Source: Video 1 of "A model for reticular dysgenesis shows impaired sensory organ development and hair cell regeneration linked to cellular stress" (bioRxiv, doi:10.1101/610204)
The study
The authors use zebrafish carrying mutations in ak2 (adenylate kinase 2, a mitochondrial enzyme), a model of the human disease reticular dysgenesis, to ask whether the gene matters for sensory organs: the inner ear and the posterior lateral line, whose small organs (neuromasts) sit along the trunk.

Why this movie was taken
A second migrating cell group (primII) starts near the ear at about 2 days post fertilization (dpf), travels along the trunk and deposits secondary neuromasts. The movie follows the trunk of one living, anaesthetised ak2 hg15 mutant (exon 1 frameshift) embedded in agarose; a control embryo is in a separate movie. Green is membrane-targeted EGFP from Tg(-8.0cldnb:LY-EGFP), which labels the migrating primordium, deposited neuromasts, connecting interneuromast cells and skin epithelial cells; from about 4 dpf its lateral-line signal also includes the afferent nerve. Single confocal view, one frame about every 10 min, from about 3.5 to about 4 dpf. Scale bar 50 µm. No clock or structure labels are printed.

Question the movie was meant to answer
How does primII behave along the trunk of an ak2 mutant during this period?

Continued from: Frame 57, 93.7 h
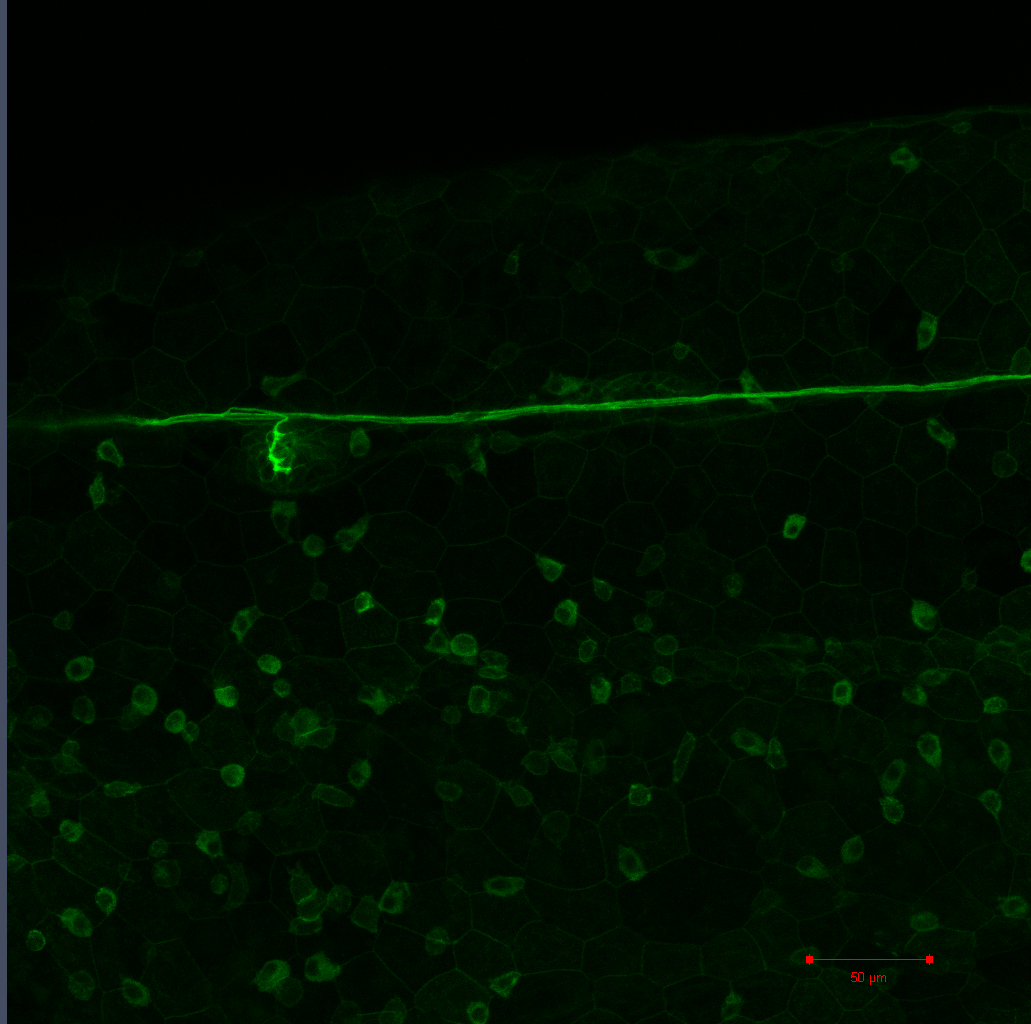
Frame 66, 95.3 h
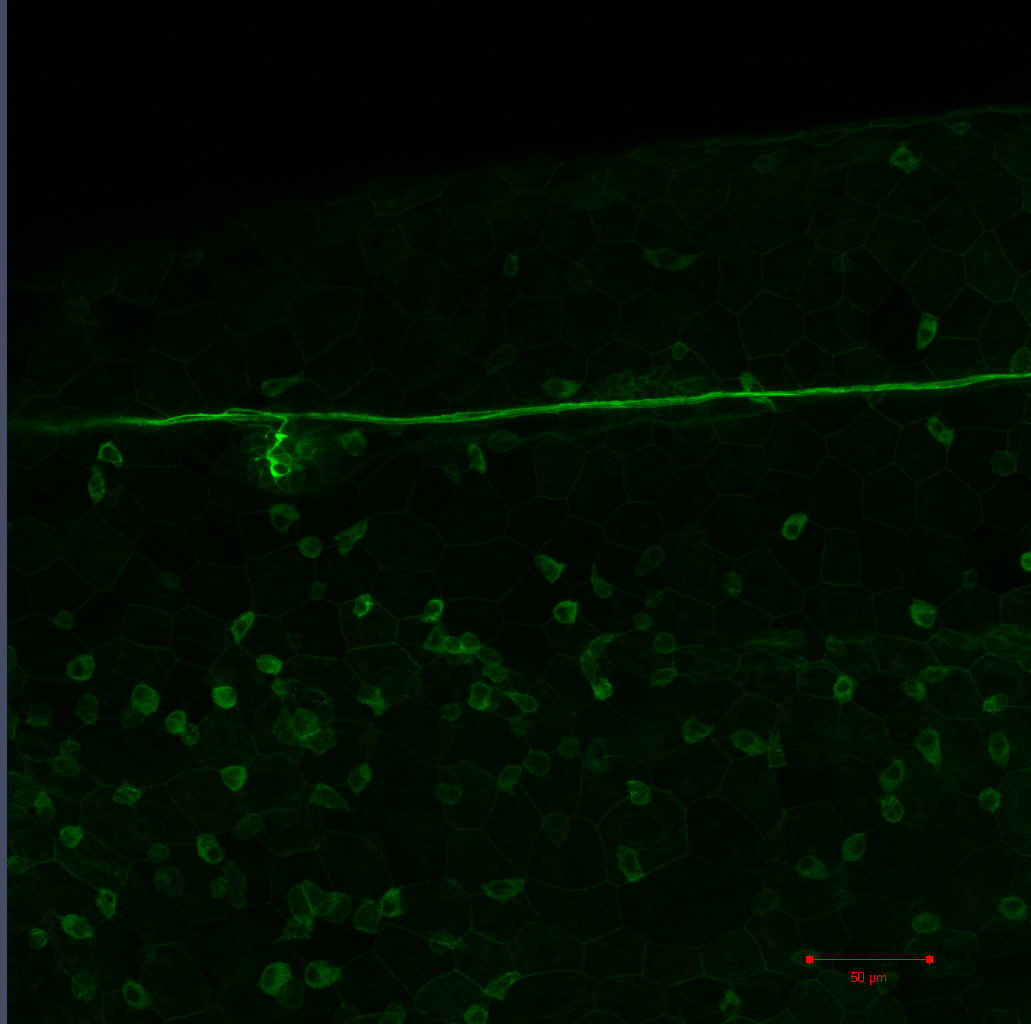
PrimII slows almost to a stop. Its front and rear gain only about 3 µm in 90 minutes as the leading cells near a second presumed ionocyte lying across the cable, while cells inside still shuffle forward. Near the front a cell rounds up at about 94.6 h and two abutting profiles occupy its place by 95.0 h, perhaps a division. Crowding at an obstacle, preparation to deposit cells, or long imaging could each cause the pause.

The afferent terminal shifts its strongest contact ventrally, so the probing cycle seems to redistribute contact among targets. A ventral spike extends by about 94.4 h and is gone by 94.8 h. By 95.3 h the blunt ventral end has become a bright, closed ring about 7 µm across, probably around a hair-cell base. Nearer the stalk, the thick process thins and grows side twigs while dimmer rounded outlines emerge beside it, which a slight focal change may help expose.

Ventrally, a large rounded presumed ionocyte is replaced by two smaller touching cells by 94.6 h, by division or by overlapping cells sliding apart. The puncta cross the star-shaped cell and move on about 35 µm as one loose cluster, more like cargo in a crawling, unlabelled phagocyte than scattered debris.

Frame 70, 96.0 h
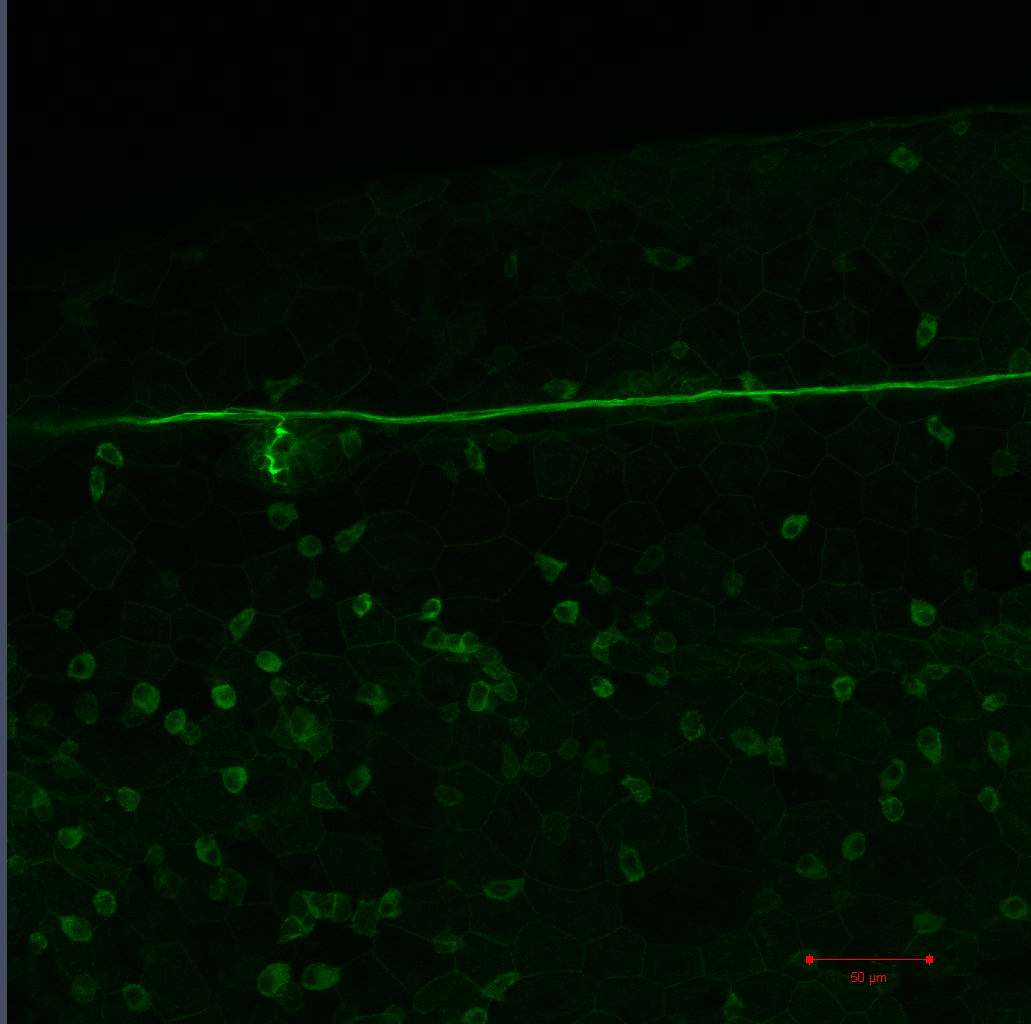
PrimII ends the movie well past its starting place and still compact. Its rear edge advances another few micrometres in 40 minutes while its front barely moves, just short of the second presumed ionocyte, so it remains slowed though not frozen. All of the group now lies beyond the first landmark ionocyte, and it has left no recognisable neuromast on the way. Migration, neurite motility and skin-cell movement all persist in this mutant, which argues against general paralysis from defective Ak2.

The afferent terminal gives up its newest contact within minutes, so the shift toward a ventral target at 95.3 h was brief too. The closed ventral ring is gone by 95.5 h, replaced by a thick process that runs past a clear rounded outline nearer the stalk, probably a hair-cell base. By 96.0 h this process has a knobbly kink, a small loop on its outer face and forked ventral twigs. Actin-driven remodelling remains the likeliest cause, though focus could affect the ring.

At the edge of the ventral group of presumed ionocytes, one cell draws in a long process and rounds up by 95.7 h, then stretches to touch a neighbour by 96.0 h. The puncta have almost stopped moving and stay clustered.

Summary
The lateral line senses water movement through neuromasts wired to the brain by an afferent nerve; migrating primordia deposit these organs. At 84.0 h this mutant already has a deposited neuromast, a cable probably containing the nerve, and a packed cell group beside it.

The group travels along the cable away from the neuromast. A presumed ionocyte just dorsal to the cable is the landmark: the group lies on its neuromast side at 84.0 h, presses against it by 86.1 h, overlaps it by 87.5 h, straddles it at 90.6 h and has cleared it by 93.7 h. It then slows near a second presumed ionocyte.

The afferent terminal remodelled throughout, alternating between rims around rounded outlines, probably hair-cell bases, and spiky twigs (open at 86.1 h, cupping at 90.6 h, forked at 96.0 h). Migration and neurite motility therefore both persist despite defective Ak2.

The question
Largely answered for this fish. The packed group, probably primII, migrates as a cohesive cluster straddling the cable. Measured against skin borders, front and rear advance roughly 70 and 65 µm in 12 hours, about 6 µm per hour on average. The pace is uneven: slow at first, near 10 µm per hour around 90.6 to 92.2 h, then only about 2 µm per hour after 93.7 h. It leaves no recognisable new neuromast here, though faint trailing cells could be missed. That alone is not abnormal: in wild-type larvae primII had deposited only about three neuromasts by 6 dpf (PMC3957165).

In the control movie a similar group leaves a similar neuromast, covers about 75 µm in its first 12 hours at up to about 10 µm per hour, and then also stops advancing, before that embryo's skin visibly deteriorates. The two fish therefore show no clear difference in primII travel. One fish of each kind cannot exclude a modest effect, and the group's identity rests on position, packing and movement.

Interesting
1. The afferent terminal repeatedly encloses and releases rounded outlines within tens of minutes to hours. The control's terminal also reshapes repeatedly, so this need not reflect Ak2 loss. It may be sampling hair cells; some twigs could instead be projections from young hair cells, which extend up to 15 µm and retract in other work (PMC4441055). I am confident of the remodelling, not of the targets. Neuron and hair-cell markers with synaptic labels, in mutants and siblings, would test this.

2. The neuromast's nerve stalk slides about 10 µm relative to adjacent ventral skin, opposite to the group's direction, mostly before 87.5 h. In the control the terminal shifts the other way, by nearly 20 µm. The neuromast could be settling after deposition, the terminal could be moving its contacts, or the embryo may have tilted, shifting deep and superficial layers differently. Confidence is moderate. Three-dimensional tracking of skin and neuromast nuclei would separate these.

3. Two presumed ionocytes on the far side of the neuromast from the group each move about 10 µm relative to skin borders, changing shape as they go. One moves mainly along the cable away from the neuromast and the other mainly dorsally, so neither looks attracted to the neuromast. In another study mature skin ionocytes did not move, and the cells that invade neuromasts came from dividing progenitors (PMC11528218), so these movers may be immature or a different cell type. Movement is fairly clear; identity and purpose are guesses. Ionocyte reporters with longer tracking would test this.

